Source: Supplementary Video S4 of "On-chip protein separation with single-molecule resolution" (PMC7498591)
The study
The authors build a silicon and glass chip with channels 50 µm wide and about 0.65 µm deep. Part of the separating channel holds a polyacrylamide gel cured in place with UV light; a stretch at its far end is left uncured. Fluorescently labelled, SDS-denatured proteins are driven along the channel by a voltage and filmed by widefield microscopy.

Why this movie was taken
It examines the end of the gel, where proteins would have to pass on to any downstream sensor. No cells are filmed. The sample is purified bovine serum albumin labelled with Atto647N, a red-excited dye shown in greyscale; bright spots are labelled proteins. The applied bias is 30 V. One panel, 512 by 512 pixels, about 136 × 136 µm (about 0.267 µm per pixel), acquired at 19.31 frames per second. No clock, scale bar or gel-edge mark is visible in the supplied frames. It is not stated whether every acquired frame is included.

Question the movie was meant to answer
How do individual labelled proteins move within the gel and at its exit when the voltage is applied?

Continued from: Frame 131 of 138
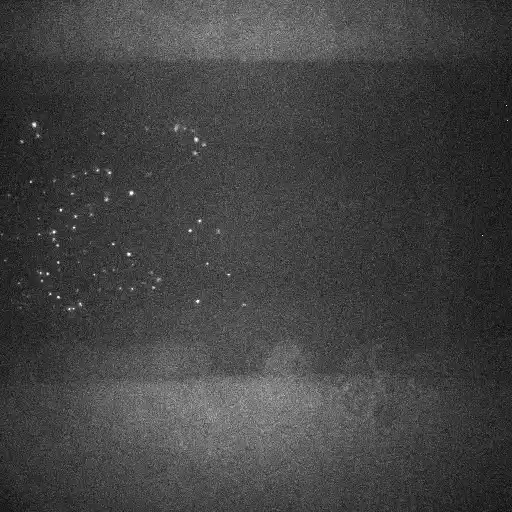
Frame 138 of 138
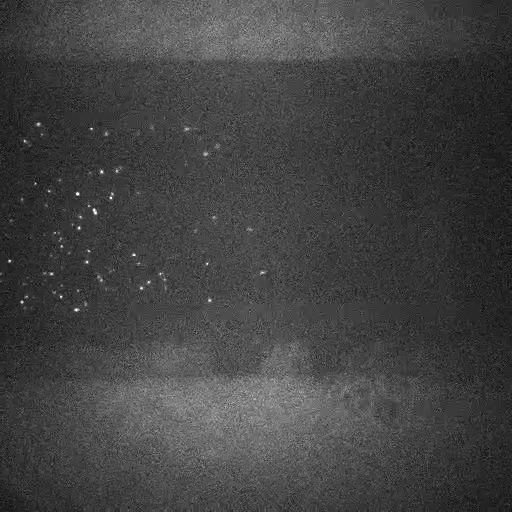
The gel end is still loosening its hold on single proteins as the movie stops, but no escape is clearly followed here. Over about 0.36 s, the front protein of the mid-lane trio and the long-stalled protein's former neighbour advance about 8 and 9 µm, each quickening from about 0.6 to 1.5–2 µm per frame as it broadens and dims. The trio's others move about 4 and 1.5 µm. The long-stalled protein stays fixed to the end. The dim wall-side leader vanishes within a frame or two, so release or dye loss remains possible.

Near the opposite wall, the cluster drifts under 3 µm, while the nearly pinned protein beside it fades almost in place, probably into another dark state.

Overall, proteins creep through the mesh, accelerate over tens of micrometres at its end and leave without queuing. They do so at much the same distance across the lane and from start to finish, so a gel that thins progressively along the channel fits best. A field or flow that changes along the channel could contribute, while pinning or wall binding holds individuals.

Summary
The field pulls negatively charged, SDS-coated albumin through a polyacrylamide mesh that holds chains back, then loses its grip near its end. The movie covers about 7.1 s, if no frames were dropped. Deep in the gel, most proteins creep about 3 µm per second (roughly 1–5) throughout. Toward the exit they speed up smoothly over tens of micrometres, dim into streaks and vanish. One was followed to 7–8 µm per frame, about 140–150 µm per second (about 2.1 s), nearly fifty times the deep pace. Most proteins passed a given speed within about 4 µm of the same distance along the channel, with no trend across the lane, and this did not change during the movie. Releases came singly or in small overlapping groups, for example near 3.0, 5.4 and 6.7 s, and no queue formed. Some individuals were held: one never moved, another near one wall crept only about 9 µm in the whole movie, flickering as others overtook it. A gel that thins along the channel fits best. More proteins populated the upstream gel late in the movie.

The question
The movie answers this mostly. Within the gel, proteins advance slowly, with individual holds and overtaking (frames 9–16, 32–46, 65–86 and 99–138). At the exit they speed up many-fold, wander more from side to side, blur along the channel and leave individually (frames 33–41 and 53–59 are clearest; 79–93 and 107–117 repeat it). The unchanging speed at each distance argues against a voltage or flow changing with time. A field that differs along the channel is not excluded, but in gradient gels the denser part carries the stronger local field, while mobility rises as the gel thins [PMC12840620], so a field effect of that kind would oppose the acceleration. In the paper's movie of a band well inside the gel, no comparable acceleration is seen. Motion in free buffer is barely resolved: released proteins blur, the illumination weakens toward that side, and disappearance can also mean bleaching or blinking. No gel edge or zero-voltage control is shown, so the gel's end is inferred.

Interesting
One protein stays at the same spot from frame 1 to 138, dimming and recovering, while others pass. It is immobile (very sure); a dead-end pore or wall binding is a guess. Reversing the field, coating the walls and imaging at different depths would help separate these.

Several spots resolve into parts that move at different speeds. In the clearest cases (frames 39, 79–86 and 97–99) the faster part had come up from behind, so one chain was overtaking another (fairly sure). One bright upstream spot gave rise to several (frames 62–78) and may be an albumin cluster coming apart (unsure). Two-colour labelling, a reducing agent and counting bleaching steps would test this.

A few dim molecules cross the mid-gel about three to four times faster than their neighbours, two of them along nearly the same line (frames 58–94 and 120–137). I am fairly sure of the motion. They could be labelled fragments, or chains following a more open path. Mapping many tracks, and labelling a cleaner sample, would tell.

The upstream gel becomes more crowded, from about 41 to 57 visible proteins in the nearest third of the field, with no matching crowd at the exit. The rise appears first farthest upstream, so a denser part of the protein band is probably arriving; dye recovery could contribute.

